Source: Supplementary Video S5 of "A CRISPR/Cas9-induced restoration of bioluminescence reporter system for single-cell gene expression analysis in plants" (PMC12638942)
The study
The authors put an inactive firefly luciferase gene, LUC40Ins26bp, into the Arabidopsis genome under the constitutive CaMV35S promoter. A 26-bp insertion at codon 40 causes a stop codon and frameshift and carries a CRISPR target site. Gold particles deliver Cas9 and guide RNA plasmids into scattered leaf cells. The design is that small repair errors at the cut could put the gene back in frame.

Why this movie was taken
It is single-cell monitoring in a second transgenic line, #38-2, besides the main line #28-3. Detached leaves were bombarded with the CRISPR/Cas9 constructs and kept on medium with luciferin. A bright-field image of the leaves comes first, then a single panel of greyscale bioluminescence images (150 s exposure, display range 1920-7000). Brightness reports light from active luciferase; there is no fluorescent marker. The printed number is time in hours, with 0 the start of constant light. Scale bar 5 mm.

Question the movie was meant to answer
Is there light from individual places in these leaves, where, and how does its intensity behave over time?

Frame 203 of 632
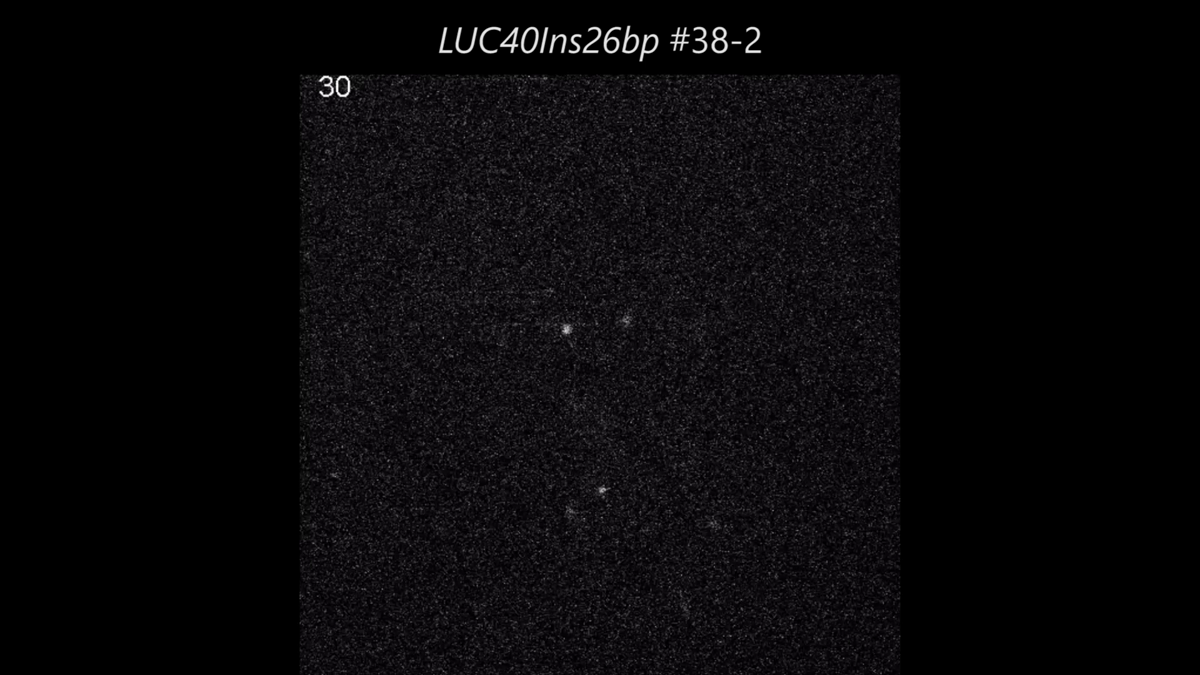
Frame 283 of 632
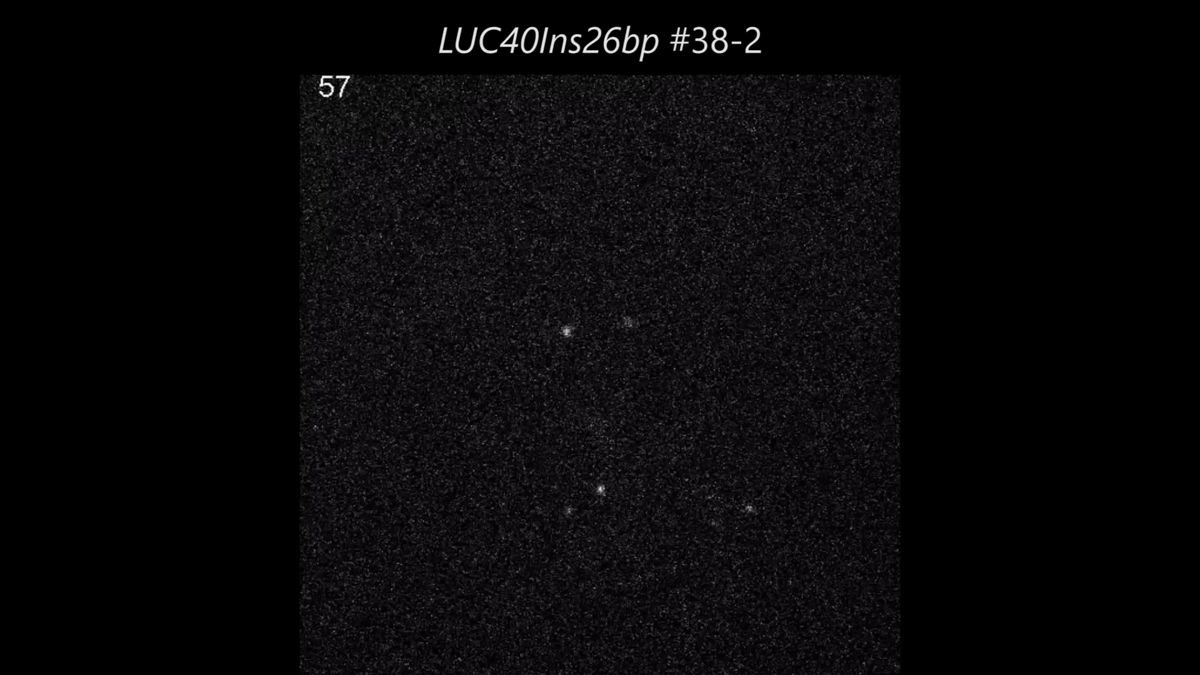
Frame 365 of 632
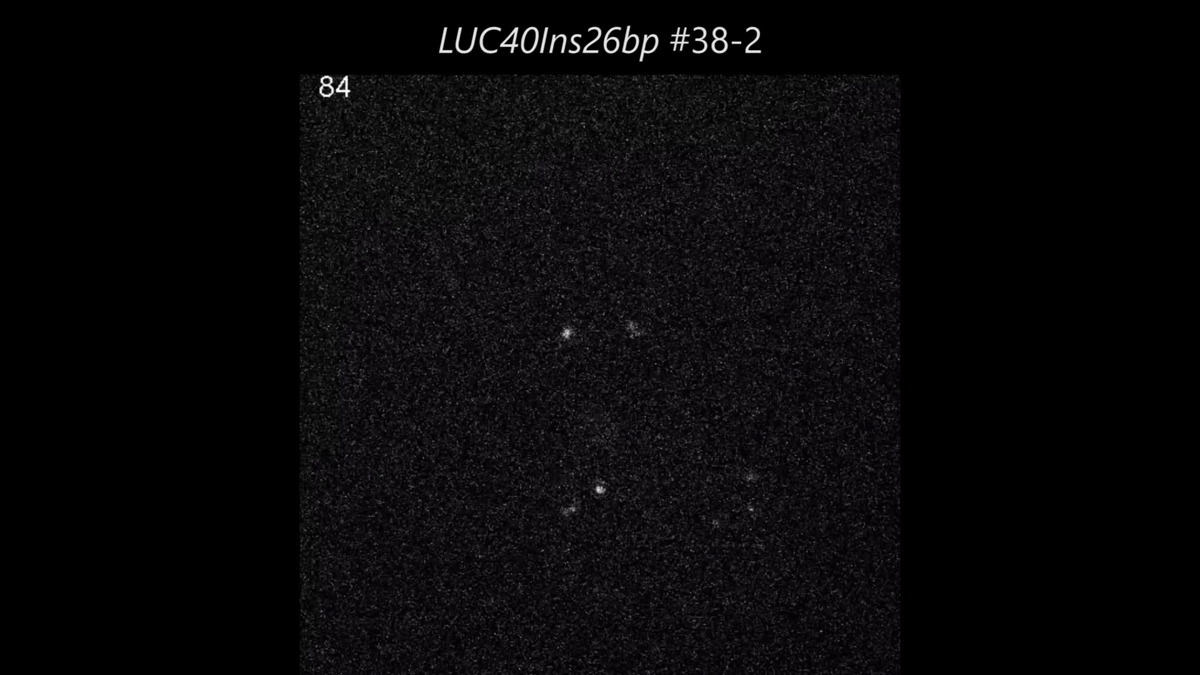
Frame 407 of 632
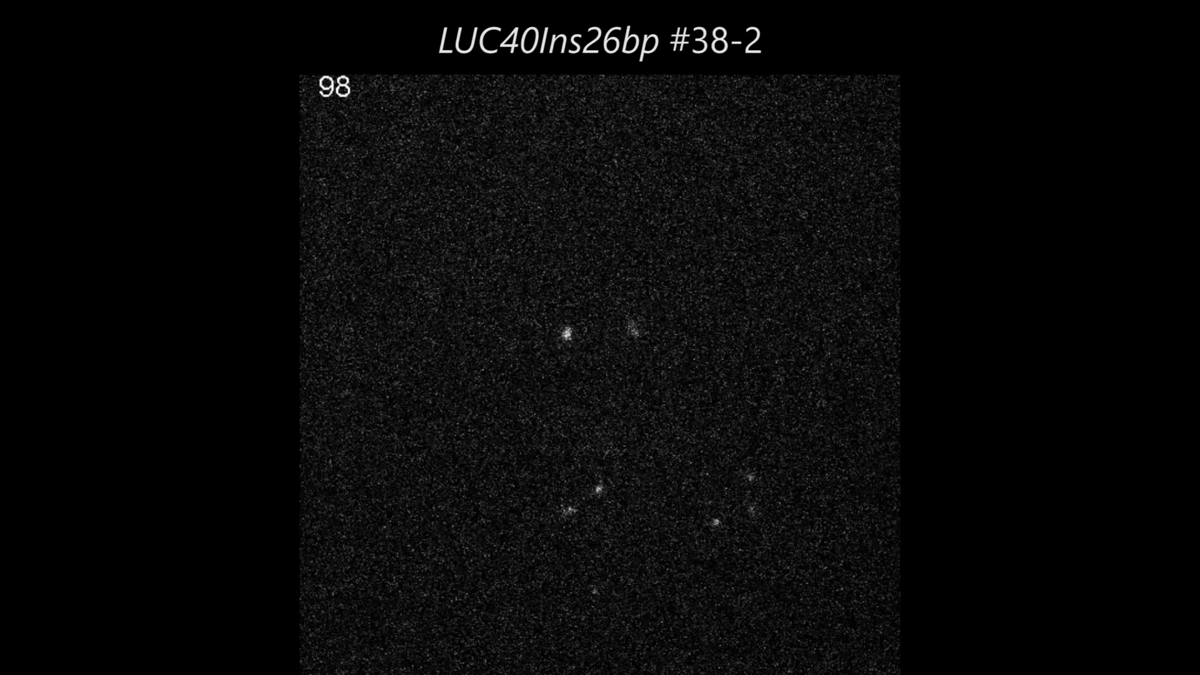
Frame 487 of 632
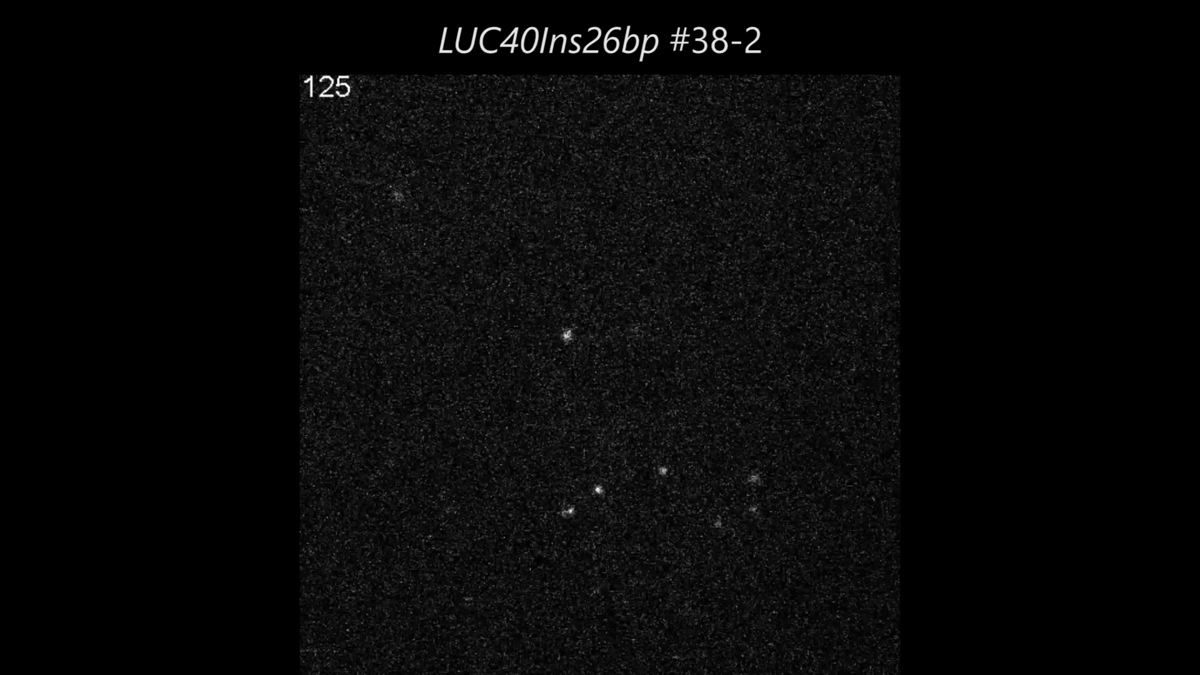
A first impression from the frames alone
Luciferase switches on in new places throughout the week, the sixth steeply from a long dark state. Seen: five places emit before 0 h. Further sources become visible at about 21-23 h, 37-45 h, 72-80 h, 108-116 h and 166-170 h. The sixth goes from undetected at 17 h to one of the brightest in the lower leaf by 30-35 h, then stays bright for days. Known: luciferase turns over, so a cell repaired soon after bombardment would be expected to approach steady output within hours to a couple of days, unless expression or luciferin is limiting. Inference: dark for more than a day followed by a steep climb fits a discrete late event (late Cas9 cutting or repair, re-cutting of an initially out-of-frame repair, or recovery of a wounded cell) better than slow build-up. Onsets after 100 h would mean Cas9 stays active, or the locus stays unresolved, for days. Release from silencing or an improving optical path is also possible.

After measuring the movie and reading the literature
New glowing spots appear for over a week
In two gene-edited Arabidopsis leaves, ten spots with no light of their own seen at the start switched on one by one, up to about ten days after the editing DNA was shot in, a delay the authors themselves mention.

The leaves carry a broken luciferase gene that lights up only if Cas9 damage is repaired in frame. Is every lit cell already lit when filming begins, or do more switch on later?

The cause first: no file here can test it. Sequencing over time, Cas9 shut-off, or a second-colour luciferase in the same cells would be needed.

What is seen is clear. Five places shine from the first frames. Ten more appear between about 19 and 168 h; eight last (one weak) and two are seen only in the final hours. Nine of the ten are in the lower leaf, which had three early ones; the upper leaf has two early and one late. Summing exposures before onset leaves nine of nine testable late sources indistinguishable from random places, at most 1-4% of later brightness for eight and 10% for the weak one. The sixth place gives 2.04 against 2.03±0.59, then becomes one of the two brightest by 30-35 h. Slow growth from the start is excluded for these nine. Because bombardment came 72 h before time zero, the delays are about 4 to 10 days.

Late cutting or repair is my favourite, at under even odds. Cells given intact luciferase directly show no persistent new spot after the 26-34 h window, up to 96 h, which argues against slow recovery, though a cell recovering late may have lost its plasmid. Some plasmid expression survives at 72 h, and slow cutting with precise repair is known in tomato protoplasts. An early edit expressed late fits the traces as well. Steepness does not decide: any switch rises at a pace set by luciferase turnover, and rises here range from 4 to 40 h.

Several measurements go against this reading. Three lasting spots appear in about eleven nonsense-guide leaves, one from about 37 h; the rough rate is 10-15-fold lower but unmatched, so no single late spot can be called an edit. Edited leaves in Video S3 gain none from about 42 to 96 h. The paper's count is flat after 24 h. Video S4 does gain two lasting spots, about 118 and 138 h after bombardment.

The authors already report it. They say a small number of spots appeared several days after transfection in this movie, name break, repair and expression as contributors, and plot the sixth place from 19 h as spot 3. What I add is a count: ten late to five early in two leaves, driven by one leaf, with filming begun too late to see early cells that had faded. It is a modest addition to a published remark.

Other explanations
1. Edited early, expressed late (35S silencing released, cell state), about 25%. For: most spots in the paper's count appear by 24 h; established cells swing widely, e.g. sixth place 55 to 135 near 118-128 h, P4 22 to 61. Against: none of P1-P5 goes fully dark, while late sources were at most 1-4% (one 10%). Not excluded.
2. Guide-independent reactivation, about 18%. For: 3 lasting spots in about 11 nonsense-guide leaves. Against: 2-3 there in about 58 leaf-days against 8 sustained in about 15 here, roughly 10-15-fold per leaf-day, but lines, light and magnification are unmatched and the leaves here were picked for many spots; none seen with sgRNA alone or Cas9 alone. No individual late spot can be assigned to editing.
3. Wound recovery, luciferin access or optical path, about 11%. For: leaves shift over the week. Against: neighbours stay detectable, onsets are unsynchronised, P5 falls while others rise.
4. Slow growth from the start: rejected for 9 of 10.
5. Camera noise, cosmic rays or display change: under 1% for the 8 sustained; the two last-hours sources are less secure, and one already falls before the end.
6. A lit neighbour by division or movement between cells: only conceivable beside P3; untested.

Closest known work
PMC12638942 (source, opened): same movie, same observation, same broad explanation. Left as new: only the onset times of the other nine late sources, the 9-of-9 pre-onset limits, and the 10 late to 5 early count.
PMC11178868 (passages opened), nearest outside paper: tomato protoplasts, Cas9 ribonucleoprotein, 72 h; slow cutting and precise repair shape indel accumulation. Same idea; differs in being a population measurement without plasmids and ending at 72 h.
PMC12235419 (passages opened): constitutive luciferase rhythms in single duckweed cells; turnover figures only, no late onset.
PMC7347009 (abstract opening only): human stem cells, end joining continues to 48 h.
Seven searches returned no other single-cell plant reactivation movie.

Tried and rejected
Slow growth from the start: rejected for 9 of 10. Light-step artefact at 0 h: no onset there. Early-versus-late rise times: unusable, S3 is displayed at 1920-2500 and clips, and S4 widths are noisy. LUC+ late onsets: none persistent after the 26-34 h window, but bright neighbours and wide display range can hide dim ones. S1: leaves drift, not counted. "Late outnumber early" as a general claim: dropped, since it holds in one leaf of two, filming began 60 h after bombardment so early cells that had already faded are missed, and S3 shows the opposite.

